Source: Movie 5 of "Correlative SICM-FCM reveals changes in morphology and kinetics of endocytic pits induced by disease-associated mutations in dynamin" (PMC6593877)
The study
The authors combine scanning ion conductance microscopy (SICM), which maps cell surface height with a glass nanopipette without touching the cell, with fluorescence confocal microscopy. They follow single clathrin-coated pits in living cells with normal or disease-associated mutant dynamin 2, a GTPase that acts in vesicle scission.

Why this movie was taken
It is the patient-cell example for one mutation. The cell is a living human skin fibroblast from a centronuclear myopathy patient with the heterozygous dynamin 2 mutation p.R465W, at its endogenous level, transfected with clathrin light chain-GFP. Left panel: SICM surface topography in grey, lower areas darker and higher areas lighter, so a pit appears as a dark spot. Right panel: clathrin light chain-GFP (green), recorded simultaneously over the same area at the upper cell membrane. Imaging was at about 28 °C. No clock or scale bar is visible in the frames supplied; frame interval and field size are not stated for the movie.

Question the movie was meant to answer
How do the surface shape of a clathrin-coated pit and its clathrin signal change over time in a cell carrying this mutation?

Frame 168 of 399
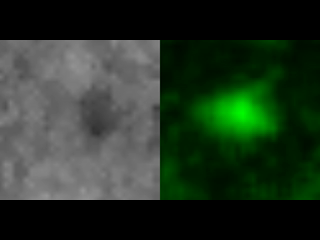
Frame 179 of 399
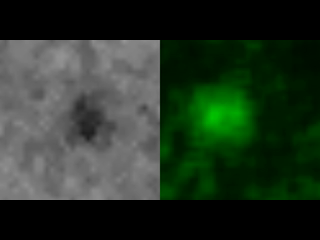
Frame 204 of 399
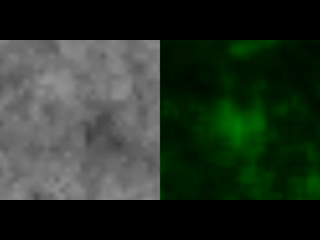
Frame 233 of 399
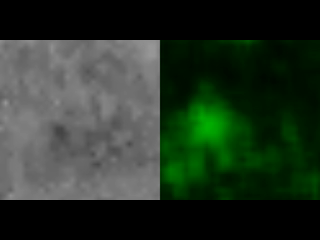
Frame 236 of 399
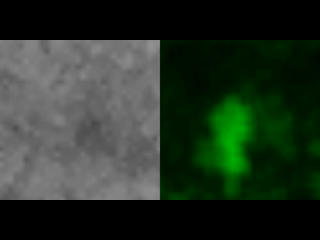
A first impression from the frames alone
Pit depth and clathrin signal run roughly in opposite phase through several cycles. Seen: the pit deepens to 179 while peak clathrin dims. Clathrin strengthens when the opening is gone (about 193-200), then falls by more than half as a depression returns (204). It brightens again when the membrane is shallow (233 and about 268-272), dims as the pit becomes very deep (290), and is brightest again as the opening is nearly lost (about 317-318). The notes treat these as separate mismatches, but together they look like a repeated antiphase. Inference: a lattice may gain clathrin when flat and shed or rearrange it when curved, or a sinking coat may leave the focal layer. Sinking alone would not easily explain a loss of more than half at a shallow depression (204). Counterexamples: clathrin and an open pit are both strong at 168, clathrin falls while the membrane is flat just before 329, and the edge pit and its clathrin are strong together at 368-374.

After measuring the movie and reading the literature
Pit depth and clathrin: no sustained antiphase
Over all 43 scans this patient-cell pit's depth and clathrin brightness do not move in opposition; they do so mainly in the first episode, and two episodes look like the known delay in which clathrin outlasts the pit opening.

The proposal was that pit depth and clathrin cycle in opposite phase in a patient fibroblast with dynamin 2 R465W, as if the coat gained clathrin when flat and lost it when curved.

First the limits. No depth stack, membrane dye or corrected cell is available, so mechanism cannot be tested. The 399 frames are 112 scans, about 17 s apart by matching Fig. 3C to the movie by eye. The proposed span is 43 scans of one hotspot.

The named mismatches are mostly real. From frame 168 to 179 the pit deepens while clathrin falls by a quarter. At 193-200 the opening is near background with strong clathrin. At 204 clathrin has more than halved as a depression returns. Measured by episode, two of four lean negative, most strongly 168-200 for peak clathrin (rho -0.67, ten scans). So the reader saw something in the early part.

It does not hold over the span. From 243 to 261 and 279 to 300 depth and clathrin rise together, and frame 318 is not the brightest. Over 43 scans the zero-lag correlation is weakly positive or nil for every measure, window and radius, and no lag is clearly negative. The deepest third of scans has the most clathrin on average. Artificial sustained antiphase was always detected, although an antiphase limited to one or two episodes would not be. High-pass filtering gives about -0.3, fading to about -0.1 or less with a slower filter. The R522H clathrin movie is in phase; the control movie is too short.

A partial account is that the coat outlasts the opening. This is seen in two of the three to six opening losses, depending on threshold: at 193, with clathrin falling about 51 s later, and at 318, falling about 34 to 86 s later by the criterion used. The other losses do not show a clean delay. In normal Cos-7 cells clathrin disappears 39 +/- 13 s after closure, and some pits re-open. The source paper describes closure followed by clathrin loss in control fibroblasts. Whether these two openings sealed or flattened is untested. Unresolved neighbouring coats probably add scatter. Focus is an unlikely main cause because the confocal plane follows the pipette.

Fig. 3C shows only the last episode, and I found no clathrin time course in Figs 2 and 3 or the text read. The sustained antiphase claim should be dropped. Repeated opening loss at one hotspot is a weak lead from one cell.

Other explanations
1. Antiphase, clathrin gained when flat and shed when curved. Sustained over the span: about 4%. Confined to frames 168-243: about 15%. For: peak rho -0.67 in 168-200 and the weaker negatives in 204-243. Against: whole-span rho nil or positive, in-phase rises 243-261 and 279-300.
2. Coat sinking out of focus as main cause (about 3%). Against: the confocal plane follows the nanopipette height (Methods); depths are under about 0.1 um (Fig. 3D), small for a confocal section (established knowledge); clathrin stays above 200 at the deepest scans.
3. The paper's widening, flattening and disintegration. Fits 313-327. About 35% that flattening rather than closure is the right word for the losses at 193 and 318; no test here separates them.
4. Several unresolved coats in one diffraction-limited spot (about 40% contributing): elongated spots at 168-177, a second spot at 238-260, centroid shifts of 14-23 px.
5. Intensity noise or F-F0 display: changes of 20-40% at 268-279 with modest shape change (about 20% contributing).
Rivals 3-5 can act together with the best explanation.

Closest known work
Nearest: PMC5953504 (opened, passages), high-speed AFM plus confocal of CLCa-EGFP in normal Cos-7. Same: clathrin outlasts the closed pit by tens of seconds; pits re-open nearby. Differs: on re-opening there, clathrin fell while closed and recovered after, opposite to antiphase; other cell and method. Left as new: only that two such delays are visible in one R465W patient cell.
PMC2731173 (opened, passages): consecutive pits at hot spots, fluctuating plaques. Differs: no topography.
PMC8976038 (opened, passages): clathrin axial position, varied curvature timing. Differs: no opening measured.
PMC6593877: the source, opened.
PMC5856840, PMC5789089: abstracts only; no antiphase stated there.

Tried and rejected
Peak v integral, maximum v mean depth, tracked v fixed windows, five radii, lags +/-8, differenced and high-pass series, sub-ranges, four episodes, and eight counts of opening loss with different thresholds. Negative values appear in episodes 168-200 and 204-243 and in the high-pass series, but not over the whole span. For scans 76-90 the integral v maximum depth gave rho +0.31, two-sided p 0.017, one of many tests, not used. The 4-scan lag did not survive the lag search. Episode correlations were not significance-tested: too few, autocorrelated scans.

